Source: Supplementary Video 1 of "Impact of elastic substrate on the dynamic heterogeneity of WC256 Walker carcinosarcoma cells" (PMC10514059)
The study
The authors film single cells of the adherent subline of WC256, a rat carcinosarcoma line, on fibronectin-coated glass or on a fibronectin-coated elastic polyacrylamide gel (40 kPa). They sort cells by shape and way of moving, judged from time-lapse sequences rather than single images, and compare the two substrates.

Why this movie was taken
It is part of the basic description of the line, on rigid glass only, with no drug or other stimulation. It is transmitted-light (brightfield) imaging with a 10x objective; there is no fluorescent marker, so grey levels show only cell outlines and optical contrast. Five panels, A to E, sit side by side; each shows a cell the authors picked as an example for one category of their classification, and other cells may also be in view. Frames are 90 s apart; the clock (minutes:seconds, bottom right) runs from 00:00 to 46:30. Scale bar (panel A) 50 µm.

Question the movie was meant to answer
What shapes and protrusions do individual cells of this line show over time on glass, and how does each move?

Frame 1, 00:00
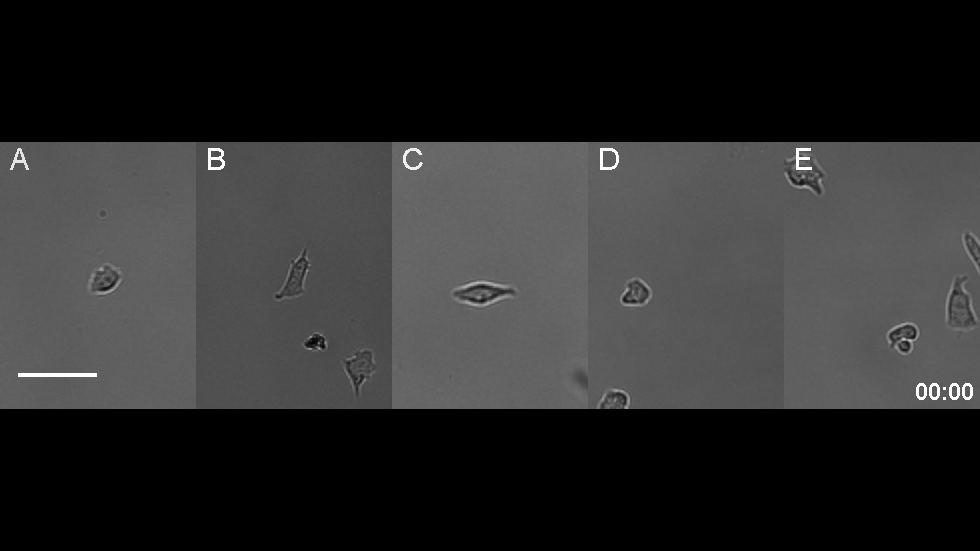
These are single rat carcinosarcoma cells on fibronectin-coated glass, each crawling or holding on with its own actomyosin machinery. In migrating cells generally, actin polymerisation pushes out flat lamellipodia, integrins grip the fibronectin, and myosin II contracts the cortex and pulls in the rear. Where cortical pressure tears or outruns the membrane's anchorage, the membrane balloons into a bleb instead. The balance of adhesion, polymerisation and contractility sets a cell's shape, and this unstimulated line evidently settles on several balances at once, which the movie will follow over time.

At the start, the cell in A is compact, about 20 µm long, with an uneven edge. The cell in B is stretched between a narrow tip and a broader end, as if pulled between attachment sites, and C is a spindle about 40 µm long, tapering at both ends, which suggests two opposed anchorages. D is small and angular, with a bright rim that implies a thicker, less spread body. In E, a bent cell carries a rounded lobe about 10 µm wide. This is probably its own withdrawn rear rather than a bleb or a neighbour: in the authors' longer sequence of the same cell (Supplementary Video 3), a tapered end that had been holding the glass lets go and draws up into this lobe within the preceding few minutes. The wedge-shaped cell beside it is flatter and better spread. One frame cannot show which ends lead or whether any cell is moving.

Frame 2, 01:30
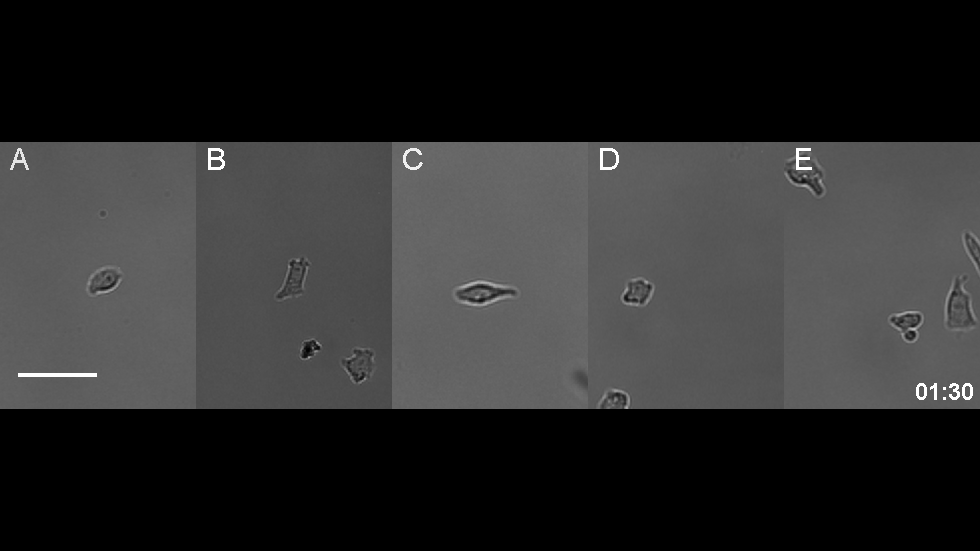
The cells in B and D are rebuilding their edges within 90 s, while the spindle in C and the wedge-shaped cell in E hold nearly steady. In B, the cell has withdrawn its narrow tip, shortening by about 5 µm, and now ends there in a broad, two-cornered edge, while its opposite slanted end hardly changes. This probably combines adhesion release and myosin-driven retraction with some actin-based spreading, but one interval does not establish a front. Its lower neighbour has also lost its thin tail, consistent with a rear anchorage letting go. D puts out several short corners with little displacement, and A becomes a smoother oval with one pointed end.

The lobed cell in E makes the largest move, about 9 µm, with its body ahead and the lobe behind, so it must be only loosely held. Its bent body has straightened into a wedge, but the round lobe persists at nearly the same size, joined at a narrow contact. Blebs in other cells usually expand and retract within a minute or two, so this persistence fits a withdrawn rear better than a fresh bleb.

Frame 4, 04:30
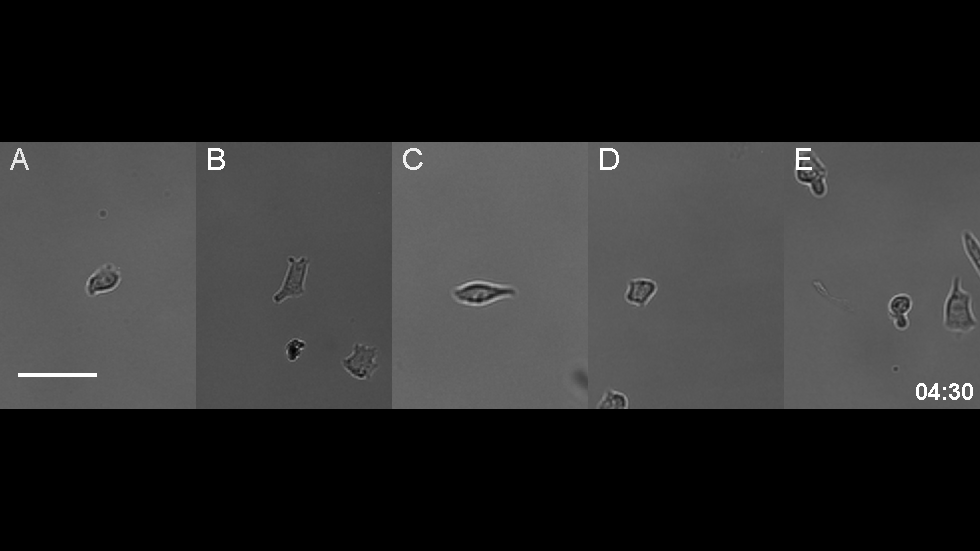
In E, the lobed cell is contracting its body into a near-sphere while remodelling bulges on one side and travelling another 11 µm or so, so its cortex now seems to dominate over its grip on fibronectin. By 03:00 its wedge had folded into a body with two lobes; at 04:30 one lobe is gone and the other is longer, trailing the body through a short neck. Body and lobe change shape together and keep their contact, as parts of one cell would, probably under pressure from myosin-driven contraction. The cell at the panel's upper edge likewise swells its finger-like projection into a blunter lobe, as it draws in its far side.

The wedge-shaped cell loses a small side projection near its narrow tip, but its broad edge does not advance. D reshapes its corners with about 2 µm of displacement, A keeps one pointed end opposite a ragged edge, and B remodels both ends in place. C hardly changes, consistent with stable anchorage. B's compact, dark neighbour shifts about 9 µm, by crawling or passive drift.

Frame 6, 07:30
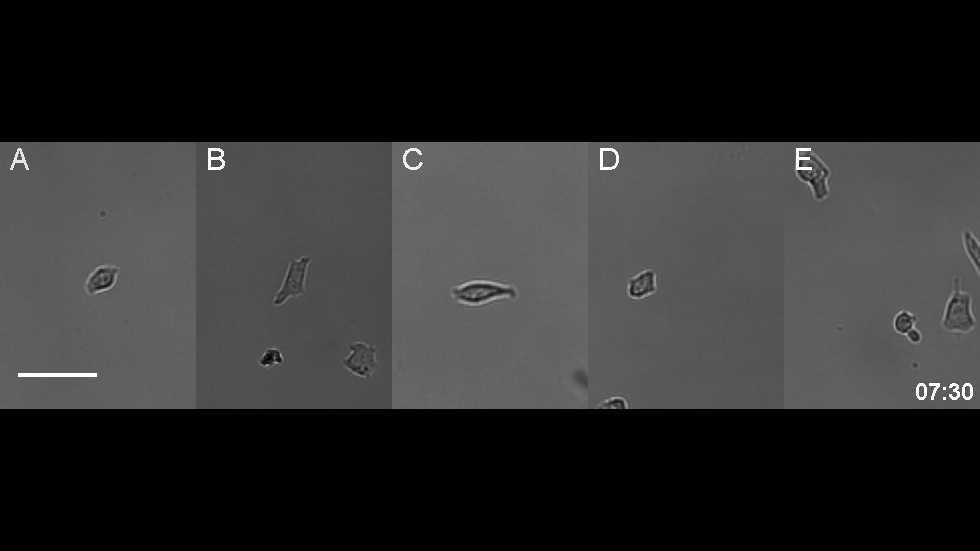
The lobed cell in E now seems barely anchored: it goes about 6 µm on its earlier course by 06:00, then about 16 µm back the other way by 07:30, with no spread front. Two free particles nearby keep drifting 12–17 µm along roughly the original course during that same jump, so the medium did not simply carry the cell back. It may have recoiled on a residual attachment, though no tether is visible. Its cortex still works, turning the body angular and then round again, while the lobe persists and swings round the body. The wedge-shaped cell beside it keeps its tip in place as its tail thins, probably as cytoplasm drains from an anchored rear.

In B, the cell withdraws one of its two corners and extends its opposite narrow end by about 2 µm, so local adhesion turnover reshapes it without net travel. Its dark neighbour moves another 16 µm while turning, without visible protrusion, so passive drift of a dead cell or debris now looks likelier than crawling.

D sprouts several corners and then becomes a rhomboid, and its body creeps about 4 µm, mostly after 06:00, on the course it has followed since the start. A grows pointed at both ends and shows no clear front. C remains steady.

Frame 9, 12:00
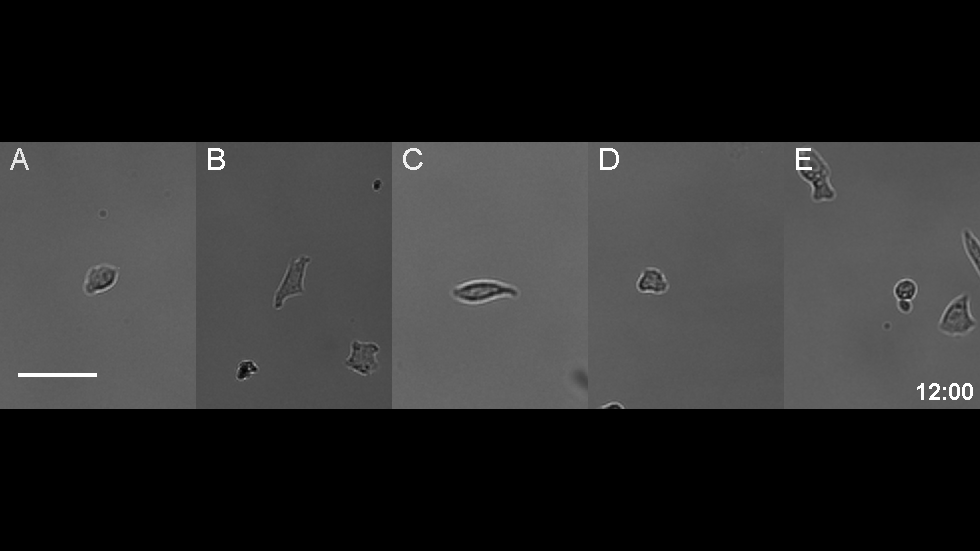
The wedge-shaped cell in E completes a rear retraction. By 09:00 its thin tail has collapsed to a stub, and by 10:30 it is absorbed into the body, withdrawing about 9 µm overall. The broad opposite edge gains only about 2 µm, so the cell shortens more than it travels. The rear's fibronectin anchorage probably let go under contractile tension, which suggests the broad edge is the front. By 12:00 one rear corner has become a new pointed tip.

The lobed cell moves about 20 µm, back on its original course, with its body ahead of the persistent lobe. It looks like migration with a trailing uropod, but the nearest free particle drifts broadly the same way at a similar pace while spread cells stay put, so passive transport could contribute. The earlier jump against the drift argues against flow alone. A bulge on the body at 10:30 is gone by 12:00, so its cortex remains active.

D now shifts about 6 µm as its corners form and withdraw, faster than before and still on the same course, probably crawling by short, local protrusions. A and B remodel their edges in place; C stays anchored.

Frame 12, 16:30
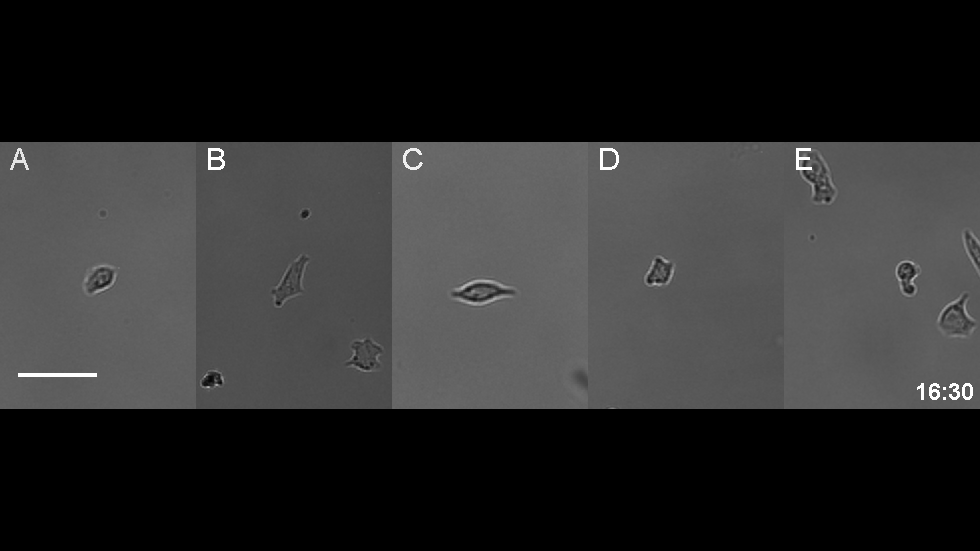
The cell in D is now clearly crawling: it moves another 7–8 µm over 4.5 min while continually remaking its angular outline. Its corners change from one frame to the next, yet its body keeps a course, so short actin-driven protrusions and contraction probably work together without a single broad lamellipodium.

In E, the wedge-shaped cell draws in its flanks and leaves a slender tail at a nearly fixed tip, while its broad edge gains only about 1 µm. This suggests the rear has kept or re-formed an anchorage as contraction continues. The lobed cell travels about 11 µm, slowing as its neck thickens by 16:30. A nearby particle speeds up and veers away, so drift alone explains this motion less well; loose adhesion may be restraining the cell.

B's dark neighbour drifts about 23 µm alongside a small particle, supporting passive transport. C gathers its bulk centrally and thins its blunter end between fixed tips. A and B reshape in place.

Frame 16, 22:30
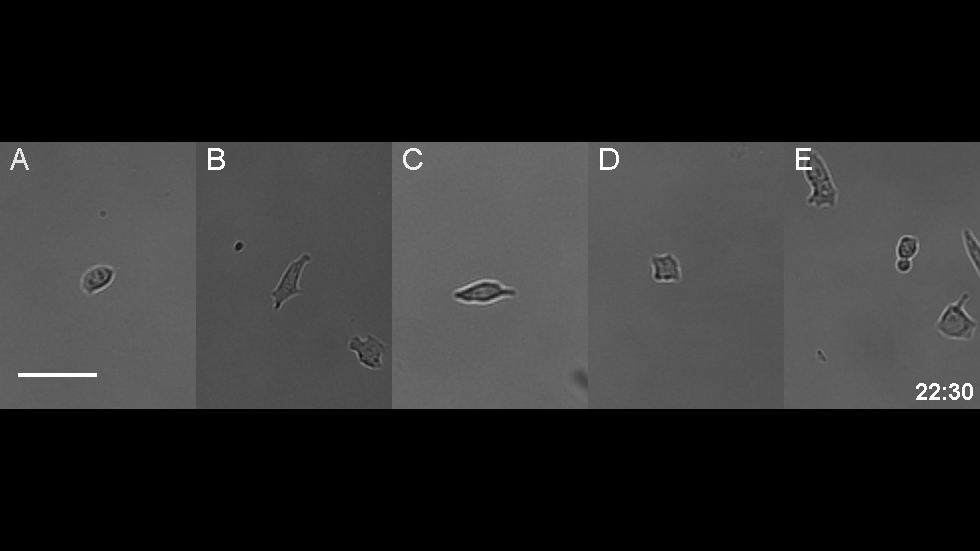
The lobed cell in E resumes travel, covering about 15 µm in 6 min with its body ahead and its lobe behind. The neck that was thick at 16:30 narrows to a pinched contact as the lobe rounds up, probably under local cortical contraction. Its body bulges sideways, turns angular, rounds, then lengthens along the path. These shape changes could help it crawl with loose adhesion, but a free particle covers more than twice that distance in 90 s, partly the same way, so drift remains possible.

The wedge-shaped cell beside it draws its rear cytoplasm away from the fixed tip, leaving a slender tail about 9 µm long. Its broad edge gains only 1–2 µm, so retained rear adhesion probably limits its advance.

D keeps crawling with changing corners, but slows to about 5 µm over the interval. C shifts bulk back into its blunter end between fixed tips, so it redistributes cytoplasm without releasing its anchors. A and B mainly reshape in place, while B's lower neighbour loses several of its corners and lengthens.

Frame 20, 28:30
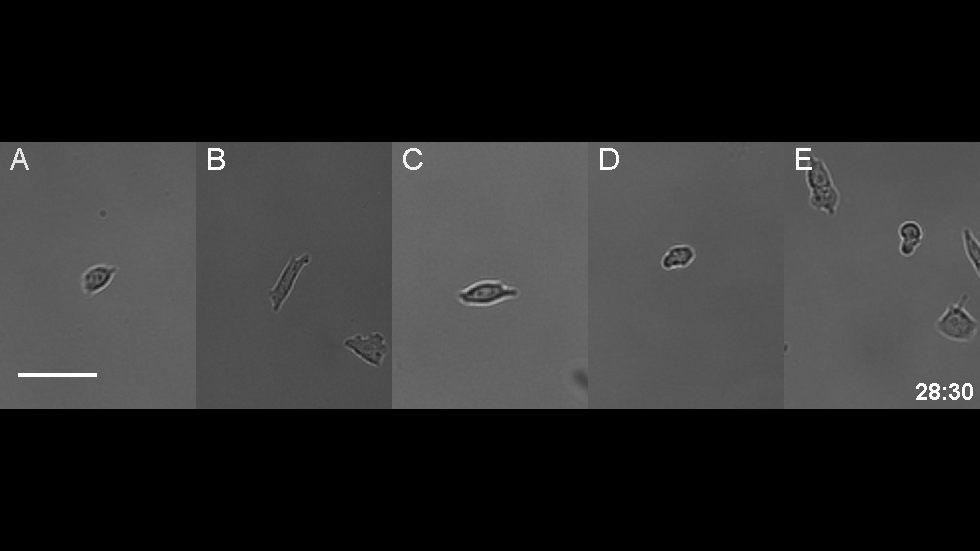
The cell in D pulls in its four corners and advances about 11 µm, most of it between 24:00 and 27:00, ending as a smooth two-lobed oval. Its crawling is therefore episodic, probably as contraction rounds up the cortex and adhesions on one side release; no broad lamellipodium forms.

In E, the lobed cell advances about 10 µm in small, consistent steps, with its lobe still behind. Free particles now move over 20 µm per 90 s on a different heading, and the neck widens as the body bends and bulges. This weakens the drift reading and favours weakly adherent, contraction-driven crawling with a uropod-like lobe, though flow may contribute.

The wedge-shaped cell rounds its broad edge into a continuous arc, probably a lamellipodium, but gains only about 1 µm while its tail tip holds.

C draws in its blunter end by about 4 µm by 27:00 while the slender tip stays fixed, so one of its two anchorages can slip or turn over. B's cell pulls in a flank corner by 25:30, becoming narrower and a few micrometres longer, as if the released flank let it stretch between its ends. Its lower neighbour spreads into a triangle. A mainly reshapes in place, and the small free particle near B drifts out of view.

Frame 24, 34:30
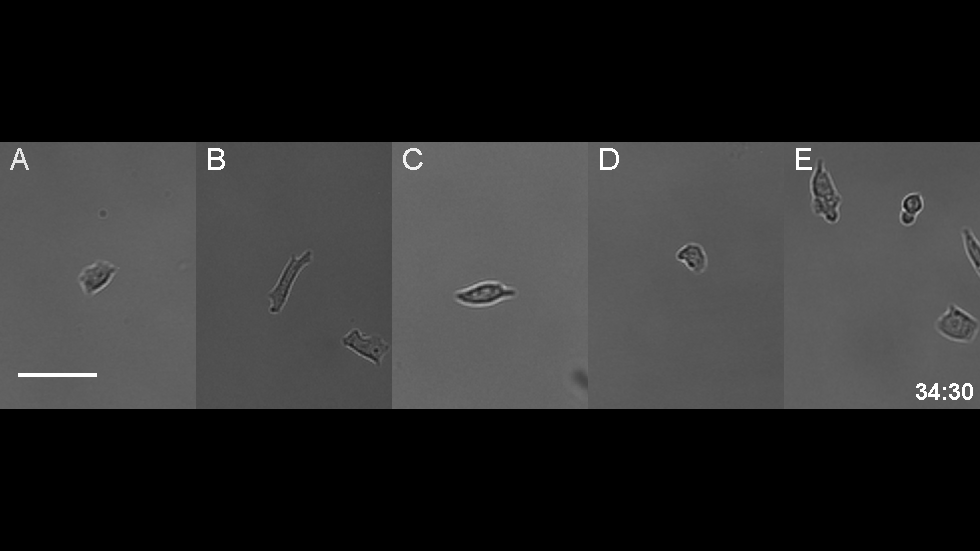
The cell in D polarises as it crawls, gaining another 9–10 µm on the same course. Its oval becomes a triangle with its flat side forward, moves most between 31:30 and 33:00, and by 34:30 has a convex, thin-looking front and a notched rear. This is probably a small actin-driven lamellipodium, so D's crawling no longer seems to rely only on short corners; whether the front lasts is still open.

In E, the wedge-shaped cell draws in its slender tail and broadens into a four-sided shape, yet its broad edge stays put. Rear adhesion therefore was not the only limit on its advance, as I had suggested; the front itself is probably weakly protrusive. The lobed cell covers about 18 µm in steady steps, body first, while its neck pinches and the lobe shrinks and rounds. Consistent heading fits contraction-driven crawling, but flow is not excluded. The upper cell advances its knobbly end as its opposite end thins into a tail.

A now has one pointed end opposite a broad, ruffled, thin-looking edge, a front–rear layout like a small mesenchymal cell's, though its body shifts by less than 1 µm. B lengthens from about 43 to 48 µm as its two ends stay spread and its middle stays narrow. C's blunter end recovers 1–2 µm. B's neighbour changes from triangle to oblong.

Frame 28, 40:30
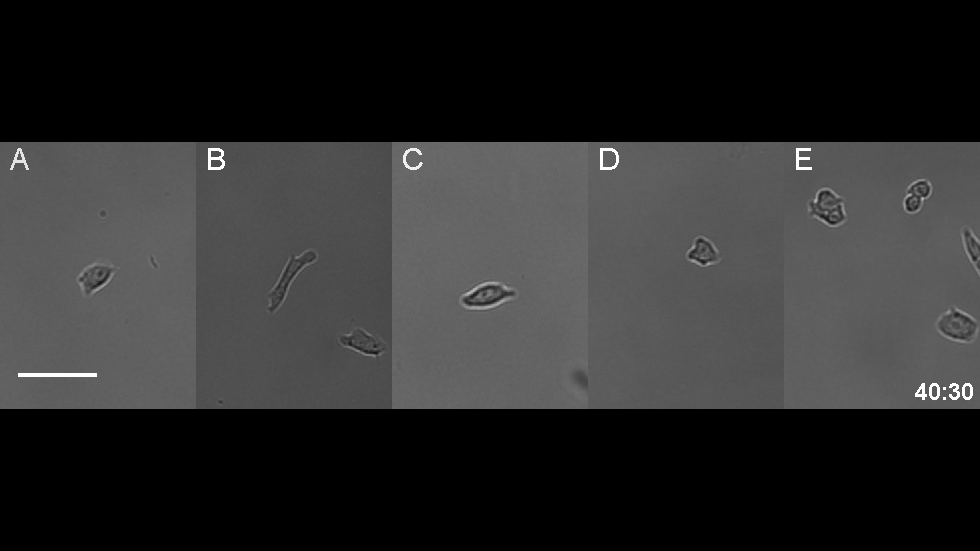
The upper cell in E completes a tail retraction. Its tapered end shortens by 36:00 and is absorbed into a rounded lobe by 37:30, withdrawing about 17 µm overall, while its knobbly end gains only about 3 µm. Rear adhesion probably gave way under contractile tension, so the cell mostly compacts, as the wedge-shaped cell did earlier.

D keeps its course, moving another 7–8 µm, but the convex front breaks up into changing corners by 37:30. Its lamellipodium, if it was one, was transient, and its polarity evidently outlasts any single protrusion.

The lobed cell in E advances about 9 µm while its rear lobe enlarges until it nearly matches the body across a pinched neck. Cytoplasm is probably shifting through the neck; the pair resembles a dividing cell, but the lobe's long history argues against that.

C withdraws its blunter end again, by about 4 µm between 34:30 and 36:00, so that end repeatedly loses and regains ground while the slender tip stays fixed. The wedge-shaped cell smooths towards an oval without advancing. B broadens one end into a blunt club, and A reshapes in place.

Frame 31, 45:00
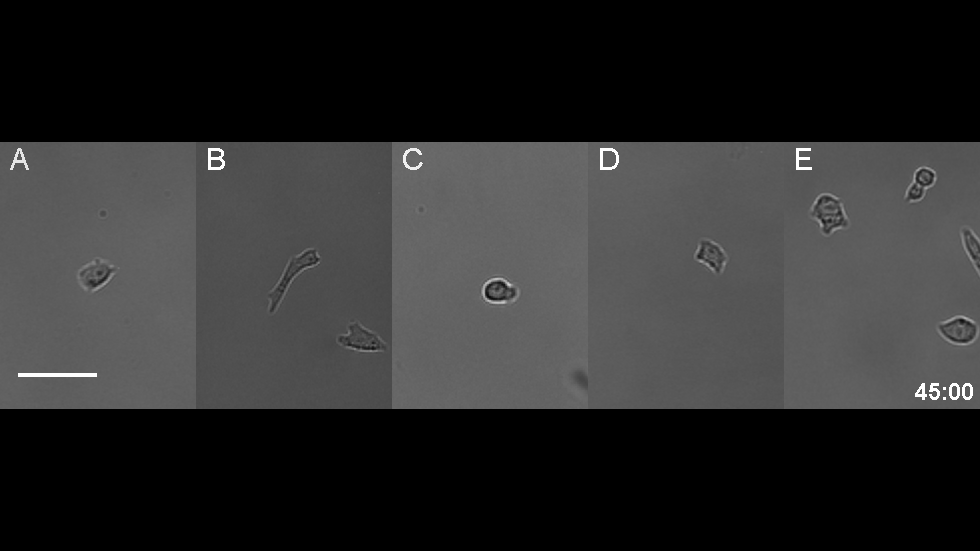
The spindle in C collapses after more than 40 min stretched between its two ends. From 40:30 to 43:30 its blunter end thins to a point while both tips hold, then within 90 s that end snaps in by about 13 µm and the body rounds up with a brighter, thicker rim. The opposite tip stays put as a small lobe, either the remnant of the anchored end or a bleb. This is probably one adhesion failing under actomyosin tension; in other cells, partial loss of adhesion is enough to set off actomyosin-driven rounding outside mitosis (PMC10165398). Mitotic rounding is less likely because C folds toward one retained end, but speed alone does not exclude it. C's shape was therefore probably a stalled balance of forces.

The lobed cell in E advances about 9 µm, body first, while its lobe shrinks and tapers into a tail. This argues further against division and supports a uropod-like rear.

E's wedge-shaped cell also contracts: between 42:00 and 43:30 its rear flank draws in by about 4 µm and its rim brightens, leaving a thicker teardrop with one pointed end, as if it were loosening its spread.

D crawls another 5–6 µm as its corners rearrange into a four-sided outline. B gathers its bulk into the club-shaped end as its other half thins, now about 50 µm long. A reshapes in place.

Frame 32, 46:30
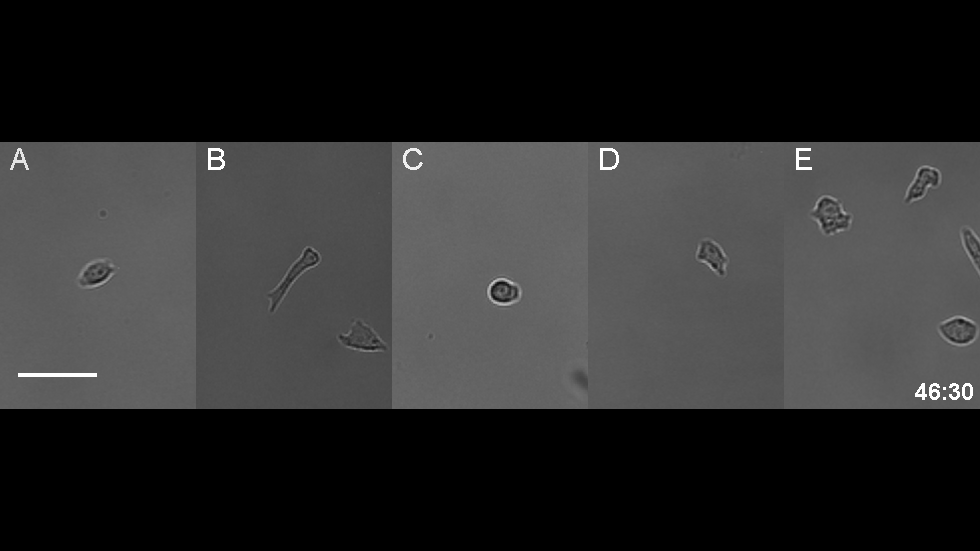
The cell in C finishes compacting after its anchor failed. Its freed side draws in a further 3 µm or so towards the former anchored end, while the small lobe there broadens and merges into the body, moving outward only about 1 µm. Cortical contraction is probably gathering the cell over its remaining adhesion. This fits a remnant of the anchored end at least as well as a bleb, though mitotic rounding cannot be excluded because the movie ends before the cell respreads or divides.

In E, the lobed cell loses its pinched neck: body and lobe become one bent, angular cell with a tapering rear. This continuity makes division or a separate neighbour very unlikely and supports a single polarised cell with a uropod-like tail. The wedge-shaped cell now tapers at both ends and stays compact with a bright rim, and the upper cell remakes its knobs in place.

D narrows one end into a short projection with little net advance. A smooths into a short spindle. B flares its club-shaped end wider while the other half stays thin, so its bulk keeps shifting toward that end although its far tip holds.

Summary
Each Walker carcinosarcoma cell balances grip on fibronectin against actin-driven protrusion and cortical contraction, probably driven by myosin II, and different cells strike different balances. D crawls about 54 µm net at roughly 1.4 µm/min, continually remaking its corners; it moves in bursts (24:00–27:00) and forms only a brief, lamellipodium-like front (34:30). A creeps about 7 µm, with a ruffled edge opposite a pointed end from about 28:30. B hardly travels but stretches from about 34 µm (01:30) to 50 µm and shifts its bulk into one club-shaped end. C holds as a spindle whose blunter end pulls in about 4 µm twice (27:00, 36:00), then thins and snaps in by 45:00 as the body rounds, probably after an adhesion fails. E's wedge-shaped cell absorbs its tail by 10:30, grows and loses another, gains about 8 µm at its broad edge, and contracts at 43:30. E's upper cell retracts its tail by 37:30 and ends roughly 30 µm from its start. E's lobed cell is displaced about 98 µm net at nearly 3 µm/min, with one 16 µm jump backward (07:30), and ends as one tapering cell. Weakly adherent crawling best fits it, though flow may contribute.

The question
The movie answers it partly. On glass, these cells appear as compact, ruffled forms (A), elongated cells with broad or forked ends (B), spindles (C), angular cells (D), and wedge-shaped or lobed cells (E). Short corners and knobs dominate; broad fronts are few (A and E from 28:30, D at 34:30). The companion videos name some of these. A's cell is in the mesenchymal set (Supplementary Video 2). E's lobed cell is labelled amoeboid until 43:30, undefined at 45:00 and 46:30, and polygonal from the next frame (Supplementary Video 3). The same legend lists bigonal cells, which C's two-ended shape probably exemplifies, and switches between polygonal or bigonal and amoeboid forms, which C's collapse may be. In earlier work, a lamellipodial WC256 subline averaged 0.72 µm/min and a weakly adherent, blebbing one 5.5 µm/min (PMC4749172); A and B fall below both, and D and the lobed cell between. At 90 s intervals in brightfield, short-lived blebs cannot be separated reliably from lamellipodia, and a few chosen cells cannot give frequencies.

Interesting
1. D holds its course while its protrusions come and go. Its polarity may reside in a lasting rear or cortical asymmetry rather than a stable front. I am confident of the behaviour, unsure of the cause. Imaging myosin II and F-actin reporters every few seconds, with and without ROCK or Arp2/3 inhibition, would test this.

2. E's lobe is the cell's own rear: in Supplementary Video 3 an anchored, tapered end retracts into it just before this movie starts, and after the end the cell spreads with a tapered tail. I am confident of that, less of what moves the cell. Its backward jump ran against the drift of nearby particles, so flow alone fails; recoil on an unseen tether is a guess. Membrane, cortex and adhesion markers with tracked beads in still and flowing medium would tell.

3. Two cells round up here by different paths. E's wedge-shaped cell contracts at 43:30; in Supplementary Video 3 it becomes round within about 10 min and forms two cells about half an hour after this movie ends, so this was probably mitotic entry. C rounds within 90 s toward one retained end, after that end thinned. I moderately favour adhesion failure, possibly a switch to the amoeboid form. Paxillin imaging, local laser cutting, and a chromatin marker with longer filming would decide.

